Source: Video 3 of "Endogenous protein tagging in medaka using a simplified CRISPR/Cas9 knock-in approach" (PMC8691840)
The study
The authors use CRISPR/Cas9 to insert fluorescent protein sequences into medaka fish (Oryzias latipes) genes, so that the proteins are tagged at their own loci, and give a first description of the resulting lines in living embryos.

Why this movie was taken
It is part of the first description of the eGFP-rab11a line, in which eGFP is fused to the N-terminus of Rab11a, a small GTPase known as a marker of intracellular trafficking organelles. It shows skin epithelial cells in the mid-trunk region of a living stage 39-40 embryo, with no experimental treatment described; embryos were anaesthetised and mounted in agarose for live imaging on a laser-scanning confocal. Left panel: bright-field merged with eGFP-Rab11a (green). Right panel: the same eGFP-Rab11a signal alone, in grey scale. The printed clock runs from 00:00:00 to 00:03:30, read here as 3 min 30 s; the frame count suggests about 10 s between distinct frames. Scale bar 10 µm.

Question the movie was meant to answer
Where is the eGFP-Rab11a signal in living skin epithelial cells, and how does it behave over a few minutes?

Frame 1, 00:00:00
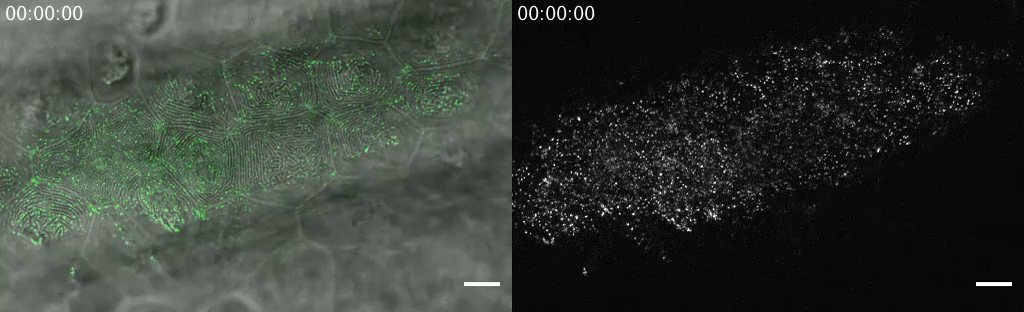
These are flat, polygonal cells of the outermost skin layer, whose outer membrane is folded into microridges, actin-supported in other fish, seen in bright field as fingerprint-like whorls inside each cell outline. Within them, eGFP reports Rab11a made from its own locus, so its amount should be close to natural. From work in other cells, GTP-bound Rab11a sits on recycling endosomes and some post-Golgi carriers; it recruits effectors that link them to microtubule motors and myosin V, and so returns receptors, adhesion proteins and membrane to the surface. An epithelium facing the water probably needs this steady supply to maintain its apical membrane and junctions. The movie asks where these compartments lie and how they behave over minutes in undisturbed cells.

At the start, Rab11a is spread over many small, separate puncta in every cell in focus. They gather into denser knots at many corners where borders meet, while the straight stretches of border carry no continuous line. The puncta vary in brightness, probably reflecting how much Rab11a each carries or small groups too close to resolve, and a dimmer, finer haze lies between them. In one cell this haze thickens into a soft cloud about 5 µm across near the cell's middle, perhaps the top of a deeper central pool; no sharply defined perinuclear cluster is seen in this section. Neighbouring skin looks empty probably because the trunk curves out of the optical section, not because its cells lack Rab11a. One frame cannot yet show which puncta move.

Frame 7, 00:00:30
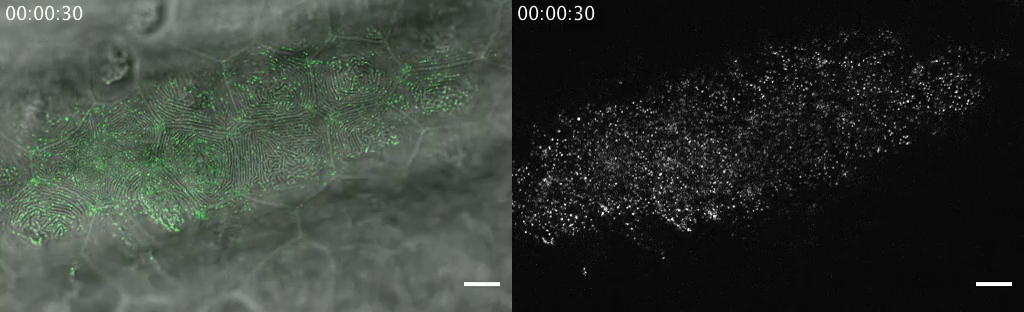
Over these 30 s the skin cells keep their Rab11a compartments dispersed, and the brightest ones hold their places. The small group of puncta near the edge of one cell, and the bright cluster along the lower margin of the in-focus patch, can be recognised in every frame, with only slight changes in shape and brightness. Cell borders and microridge whorls do not shift either, so the tissue itself is steady. Such persistence suggests endosomes that are tethered. In HeLa cells, myosin Vb, a Rab11a partner, is proposed to hold peripheral endosomes in the cortical actin (PMC2533098), and the same could apply here, though the frames do not show what holds them.

Most dimmer puncta stay too: about three-quarters of the fainter half have a punctum within 0.4 µm of the same place 30 s later, against a fifth expected by chance. Those not found again may have left, faded or slipped from focus. In other cells motors pull Rab11 vesicles at around 1 µm/s, far enough in 10 s to pass many neighbours and lose their identity here, so directed transport by a minority is possible but not shown. The exception to the stillness is the soft central cloud in one cell, which keeps its place while its fine pattern changes between frames. No net flow toward cell borders or cell centres is visible.

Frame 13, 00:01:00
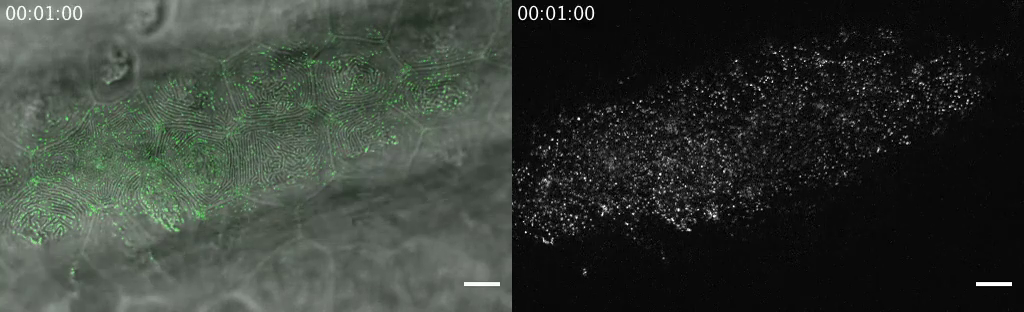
The skin cells keep their Rab11a compartments in the same steady, dispersed arrangement for a second half-minute. The small group of puncta at one cell's edge keeps nearly the same layout in every frame, and the microridges beside it do not rearrange. Bright Rab11a compartments can thus stay put for at least a minute, which strengthens the idea that they are tethered or confined. Many puncta lie among the ridges in the same focal view, so they are probably close beneath the apical membrane, a suitable place for recycling cargo back to it, although no fusion is visible. In zebrafish, losing the Rab11a partner myosin Vb piles up Rab11 endosomes in the outer skin cells and clears ridges from the middle of their surface (PMC4169241), so this membrane does seem to depend on the pathway.

Fainter puncta mostly hold their places as well, about three-quarters over this half-minute, and no path of a travelling punctum can be traced. Another change is in out-of-focus shading beneath the skin, perhaps from blood flow or other movement in deeper tissue; the skin cells do not shift with it.

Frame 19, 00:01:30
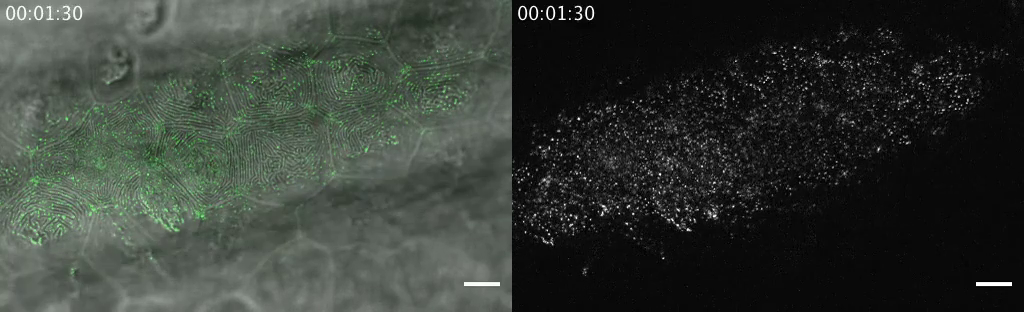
The skin cells hold their Rab11a compartments in place for a third half-minute, with no shift toward cell borders or centres. The whole pattern has dimmed slightly, by roughly a tenth since the start, evenly enough across the cells that bleaching of eGFP is more likely than loss of Rab11a from any one site. The group of puncta at one cell's edge stays recognisable, and a small cluster at a nearby corner where cell borders meet also persists through every frame. Corners are a general site: most of those in focus carry about twice the Rab11a signal of their surroundings, whereas the middles of the borders carry no excess. Recycling there could help renew junction proteins; in fly follicle cells Rab11 delivers E-cadherin to the adherens belt (PMC4792928), though no cargo is labelled here.

A lasting spot need not mean unchanging contents. Rab11a normally cycles between membrane and cytosol, and vesicles can arrive and leave, so these sites may be steady while their molecules turn over; this movie cannot separate the two. Most fainter puncta hold their places too, so any fast-moving population is a minority or escapes this sampling.

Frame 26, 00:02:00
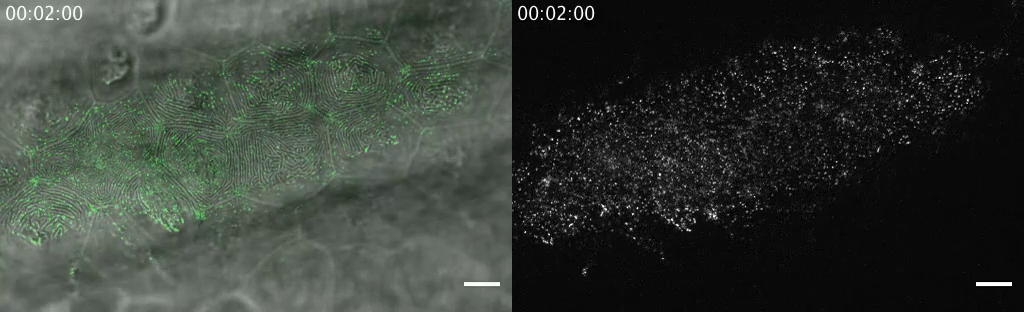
The skin cells still hold their brighter Rab11a compartments in place, now for two minutes. A lone bright punctum in the cell with long, straight microridges stays at the same spot among the ridges in every frame, so the persistence is not limited to clusters. In the neighbouring cell, some puncta form short rows parallel to the ridges, and the bright group along the lower margin also has a streaked, ridge-like layout. Across the in-focus cells this alignment is a weak tendency. The actin-rich cortex beneath the ridges may therefore confine where these compartments sit, although ridges could also imprint stripes on the signal by bending light.

The straight-ridged cell shows roughly half as many distinct puncta per area as this neighbour, and fewer than two other adjoining cells. That could reflect real differences in recycling activity. The section crossing the curved skin at different depths remains possible, although the ridges are equally sharp in all four cells. Most faint puncta also keep their places, and deeper shading shifts while the ridges stay put, so no directed transport is shown.

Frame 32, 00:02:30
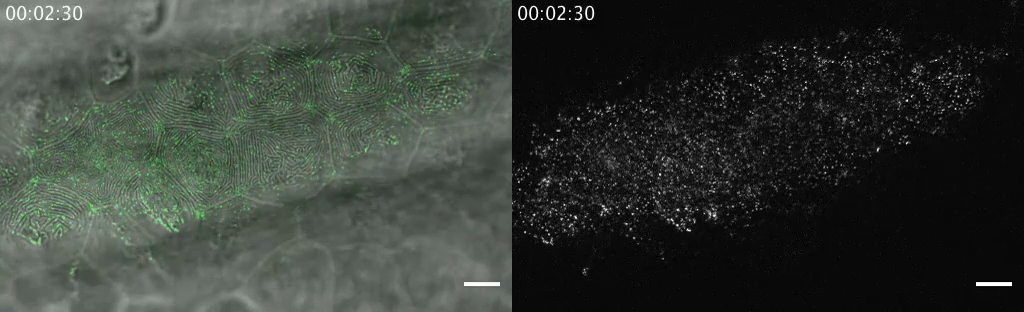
The skin cells keep the same Rab11a layout through two and a half minutes, with no build-up or redistribution; only the slow, general dimming continues, probably as eGFP bleaches. The lone bright punctum in the straight-ridged cell is still in place among the same ridges, and a small group of puncta persists at that cell's lower corner, where borders meet, another example of the corner enrichment, although puncta also lie all across the cell surfaces.

Such steadiness does not mean that recycling has stopped. In cultured cells, cargo taking the slow Rab11 route typically needs several minutes or more to return to the surface, so a compartment could release small carriers while staying put itself. Carriers below the resolution here, or moving between frames 10 s apart, would be missed. The puncta that can be seen mostly stay, faint ones included. Visible turnover is clearest in the soft central cloud of one cell, whose fine pattern keeps changing in place, perhaps because many small carriers crowd there.

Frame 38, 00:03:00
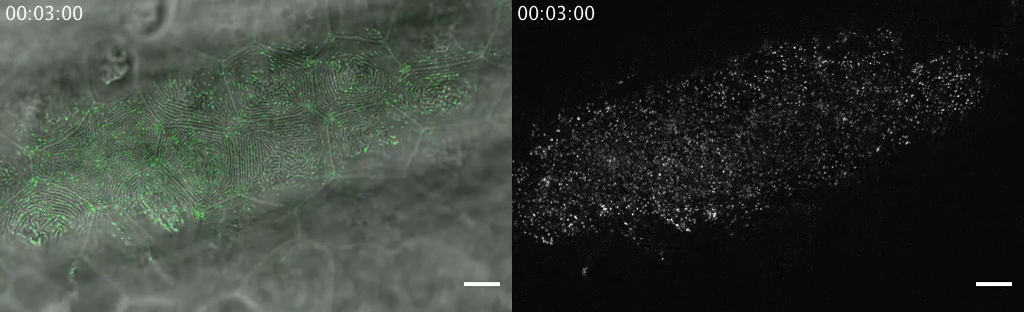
One skin cell now loses a Rab11a compartment that had looked fixed: the lone punctum among the straight ridges fades over about 30 s and is close to the local background by 00:03:00, much faster than the general dimming. It does not visibly travel or split. Its Rab11a may have been released to the cytosol, the compartment may have fused or moved out of the thin section, or it may have left between frames; the movie cannot say which. The corner group below it stays, as do nearly all other bright compartments, so this is an isolated loss within a stable layout.

The microridges keep their pattern. In zebrafish skin, ridges can bend, break and join between images two minutes apart (PMC4309568), so this cortex is probably quiet, which fits compartments being confined near it. A few Rab11a puncta also persist along borders of the neighbouring cells beyond the sharply focused patch, including an isolated one on a thin border line. This supports the earlier reading that those cells contain Rab11a but lie mostly outside the optical section. Most fainter puncta hold their places as well, and these frames neither show nor exclude rapid carrier traffic between the stable sites.

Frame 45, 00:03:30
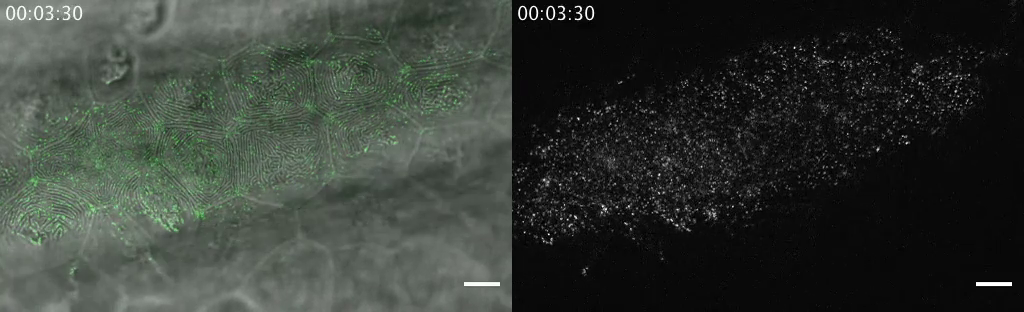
The skin cells end the movie with nearly all their brighter Rab11a compartments still dispersed and in place: the edge group beside the curved ridges and the isolated border group in a neighbouring cell persist through this last half-minute, while the lone punctum that faded from the straight-ridged cell does not return. The deeper shading shifts again while borders and ridges stay put. Over 3.5 min, then, Rab11a marks many small compartments across each cell, concentrated at corners, with a long-lived bright set, occasional loss of one, and no net redistribution. The signal as a whole is about a fifth dimmer than at the start, most simply by bleaching. Local recycling from many sites would suit a broad, flat cell, but neither cargo nor fusion is seen.

Many cultured cells gather Rab11a around the centrosome. Here the soft cloud near one cell's middle, still present and still changing in its fine pattern, may be the top of such a pool, but a section near the ridges cannot show it. About six in ten of the fainter half of the puncta still have a counterpart at their starting place after 3.5 min, so most are not in continual transit; faster imaging with labelled cargo would be needed to catch carriers moving between them.

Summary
The outermost skin cells carry Rab11a on many small compartments spread across each cell. In other cells, Rab11a on recycling endosomes and some post-Golgi carriers recruits motor adaptors and tethers that return membrane, receptors and adhesion proteins to the surface. Here eGFP reports Rab11a made from its own locus.

At 00:00:00 the puncta lie among the microridges, so many are probably just beneath the apical membrane; they are denser at cell corners, and one cell has a soft cloud about 5 µm across near its middle. At 00:01:00 and 00:02:00 the brighter groups are still in place, including the one along the lower margin of the in-focus patch, and nearly all persist to 00:03:30 while borders and ridges hold their pattern. One lone punctum fades out between 00:02:30 and 00:03:00. The signal as a whole dims by about a fifth, probably by bleaching. The cells therefore keep a stable layout, perhaps because cortical actin confines the compartments; in HeLa cells, the Rab11a partner myosin Vb is proposed to tether peripheral endosomes in this way (PMC2533098). Stable places need not mean stable contents, since Rab11a and cargo could turn over within them.

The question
The movie answers the location clearly for this optical section: eGFP-Rab11a is in dispersed puncta of varied brightness across the cells, with about twice the surrounding signal at most cell corners, no excess along the middles of borders, and a dim haze between. The frame at 00:00:00 shows this, and every later frame agrees.

It answers behaviour partly. Comparing 00:00:00, 00:02:00 and 00:03:30 shows no net movement toward borders or centres. About 95% of the brightest tenth of puncta, and about 60% of the fainter half, still have a punctum at the starting place after 3.5 min, against about 20% by chance. Sampling every 10 s cannot catch fast carriers or follow those that vanish. In a caudal-fin recording of the same line, which also includes nerve and sense organ, the pattern changes faster over 10 s, so the stillness here may not hold for every tissue or depth. Fusion, cargo return and any deeper perinuclear pool are not shown. Cells outside the section cannot be judged.

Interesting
1. Rab11a gathers at corners where cell borders meet: 16 of 19 corners exceed nine-tenths of random sites, and the pattern lasts throughout. They could renew junction proteins locally. I am confident of the enrichment in this section, less so of its cause, since corners may differ in depth or thickness. Image full cell volumes with labelled E-cadherin and a cytosolic control, then test dominant-negative Rab11a.

2. The central cloud in one cell stays in place while its fine pattern changes faster than in most of the patch. Small carriers may be moving in and out of a deeper central pool. Confidence is low to moderate, because it is one cell and the cloud is unresolved. Image at several frames per second through depth, with Golgi and centrosome markers.

3. Some puncta form short rows parallel to microridges, a weak tendency. Cortical actin may confine endosomes, or ridges may imprint stripes optically. Confidence is low. Image Rab11a with an actin marker, compare with a diffuse fluorophore, and see whether mild actin disruption frees the puncta.

4. The straight-ridged cell shows about half as many distinct puncta per area as three adjoining cells, although its ridges are equally sharp. Ridge pattern and recycling activity may be linked, for example through cell age or cortical tension. Confidence is low, because it is one cell and depth may differ. Count puncta through full volumes in many cells, scoring ridge pattern.

